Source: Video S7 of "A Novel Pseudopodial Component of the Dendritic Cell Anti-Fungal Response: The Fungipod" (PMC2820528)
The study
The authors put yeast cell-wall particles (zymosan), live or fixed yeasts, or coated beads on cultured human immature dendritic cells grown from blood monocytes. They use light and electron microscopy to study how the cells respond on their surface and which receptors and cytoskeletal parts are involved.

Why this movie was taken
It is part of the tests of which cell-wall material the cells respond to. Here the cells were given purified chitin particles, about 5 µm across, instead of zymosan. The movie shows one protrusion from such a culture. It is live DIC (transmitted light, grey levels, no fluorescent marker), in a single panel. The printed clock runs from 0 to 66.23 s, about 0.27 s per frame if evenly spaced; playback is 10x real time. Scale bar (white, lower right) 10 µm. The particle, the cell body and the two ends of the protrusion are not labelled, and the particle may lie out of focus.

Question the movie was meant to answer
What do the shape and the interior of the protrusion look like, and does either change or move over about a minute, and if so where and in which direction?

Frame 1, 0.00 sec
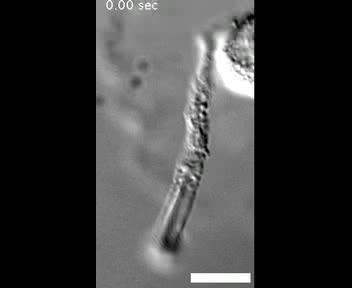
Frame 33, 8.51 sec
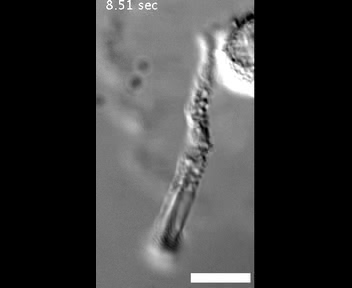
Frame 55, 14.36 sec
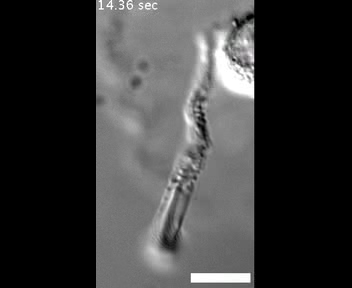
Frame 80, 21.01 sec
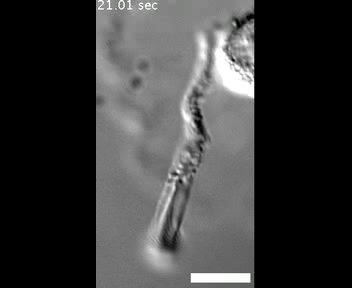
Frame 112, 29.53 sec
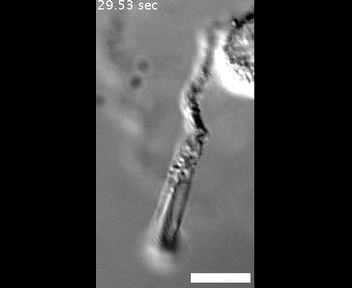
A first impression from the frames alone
Smooth zone keeps feeding folds into the moving part without being used up. Seen: granules and folds leave the border for about a minute and travel some 9-10 µm toward the narrow end. The border itself shifts only 2-3 µm, the far end stays nearly fixed, and the smooth zone ends as long as or slightly longer than it began. New arches, spots and beads keep appearing just behind the moving folds. Inference: smooth surface is turned into folds at a nearly standing front and replaced from the far end, much like a treadmill. Stretching, or unfolding of hidden reserve membrane, are alternatives. A standing smooth-to-folded front in a protrusion about 4 µm wide is not explained by simple filopodium-like flow.

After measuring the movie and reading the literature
Rearward flow bunches up where folds appear
In one dendritic-cell protrusion attached to a chitin particle, material streams away from the particle end, and the smooth surface turns lumpy in the same short stretch where the stream slows and its pattern shortens, though whether the squeezing causes the lumps is not shown.

What could not be tested comes first: there is one protrusion, no actin or membrane label, no photobleaching and no z-stack. Cause and mechanism are inference.

A dendritic cell touching a chitin particle has built a shaft about 4 µm wide, smooth toward the particle, lumpy further back, then a narrow zigzag. The first reader saw lumps leaving a nearly fixed border while the smooth part was not used up. The pixels confirm it: a patch moved from 10.2 to 20.3 µm, the far end held still (SD 0.10 µm), and the border moved 0.5-2 µm. At 0.218 µm/s about 14 µm crossed the border, twice the visible smooth zone.

The smooth part's bright edges stand still, but long parallel lines cannot show sliding. With fixed structure removed, faint marks at 5-8 µm move rearward at 0.19-0.27 µm/s; correlation is weak and background gives zero. That speaks against stretching from a fixed end. The last 4-5 µm is untested. Tip-fed flow is the authors' own conclusion, with 225 +/- 55 nm/s and this movie cited.

I did not find in the paper what happens at the border. Speed falls from 0.218 at 10 µm to 0.166 at 14 and 0.125 at 20 µm. Material pairs starting at 9.5 µm shorten to a median 0.77 in 19 s and their texture rises 2.16-fold, in 22 of 22 overlapping windows, which are 5-6 separate patches; rigid controls give 0.95-1.03. A separate scale fit agrees.

Does squeezing make the folds? Patches that shorten more gain more texture (rho about -0.7), but a shift test that respects slow drift is not significant (2 of 21 shifts as strong). Beyond the border the shaft still shortens 14%, with texture rising in only 14 of 22 windows. One of four lab-frame windows showed no steady fall. So shortening alone is not enough. Loss of actin leaving slack membrane fits as well: the paper reports weaker actin in convoluted parts. Twist and tilt remain possible.

The zymosan movie S4 has the flow without a speed trend (0.170-0.184 µm/s) and no texture gain, but its shortening measure is noisy (0.97, 28 of 45 below 1) and its convoluted part is out of frame.

The nearest paper is the source itself; fast-to-slow flow boundaries are known in flat cells and filopodia buckle by twist. New here is only the slowing, shortening and roughening at one standing border. Photobleached stripe pairs in labelled actin and membrane, with z-stacks, would decide.

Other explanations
1. Stretching of the smooth zone from a fixed end. For: end fixed; smooth-zone speeds weakly measured, s<5 untestable. Against: speed should climb along the zone; marks are at full speed by s=5-8 and then slow. About 7%; stretching limited to the last 4-5 µm is not excluded.
2. Folds only coming into focus at the border. For: far end and particle are out of focus. Against: longitudinal edges are comparably sharp at s=7-10 and beyond; faint marks already move there. About 8% as main cause.
3. Slowing is foreshortening by tilt. For: the upper part blurs and the shaft swings. Against: 0.218 to 0.166 needs about 40 degrees of relative tilt over 4 µm; the speed ratio between s=20 and s=10 changes over time from 0.45 to about 0.6-0.67, so a fixed tilt cannot be all of it. About 15%; needs a z-stack.
4. Loss of actin along the shaft leaving slack membrane. For: text says F-actin is weaker in convoluted proximal parts and cytochalasin D leaves disordered membrane, shown in Fig 3B-C; texture gain is confined to the border though shortening continues beyond. Against: nothing measured here. About 40% as cause of the folds, equal to compression.
5. Twist. For: paper reports growth with rotation, kinking, supercoiling. Against: no rotation measured by me. May coexist; about 10-15%.
6. Codec or centreline artefact. Against: keyframe-only, lab-frame and rigid controls. Under 4%.

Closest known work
Nearest: PMC2820528 (source, opened). Same: layout, rearward flow, speed, tip polymerisation model, this very movie. Left as new: slowing, shortening and texture gain at a nearly standing border, in 1 protrusion.
PMC2535565 (opened, passages): abrupt fast-to-slow retrograde flow boundary, compression at it suggested. Differs: flat adherent cells, boundary set by focal adhesions, far larger drop; no folding in the passages read.
PMC8960877 (opened, passages): filopodial retrograde flow 150 +/- 131 nm/s, twist and buckling, attributed to twist and not membrane compression. Differs: thin filopodia, no standing smooth-to-folded front in the passages read.
PMC2518865 (search abstract only): rearward transport along actin protrusions. The fungipod search gave only the source paper.

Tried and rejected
Raw correlation in the smooth zone gave zero speed because fixed edges dominate; static pattern removed instead. Compression causing folds as a demonstrated claim: rejected, since the time link fails the circular-shift test and shortening continues beyond the border without texture gain. Window at 59-64 s (-0.0216/s) is a tracking failure at s=9.5; s=8-9 block averages (SD 0.13) unreliable. S4 at 0.5 µm is an edge failure. My first draft gave texture at s=12-14 as 10-27; the values in a check are 7.5-27. It also compared flux with the whole shaft to the far end; the contact is out of focus, so the comparison is now with the visible smooth zone. Slow movies cannot resolve the flow.

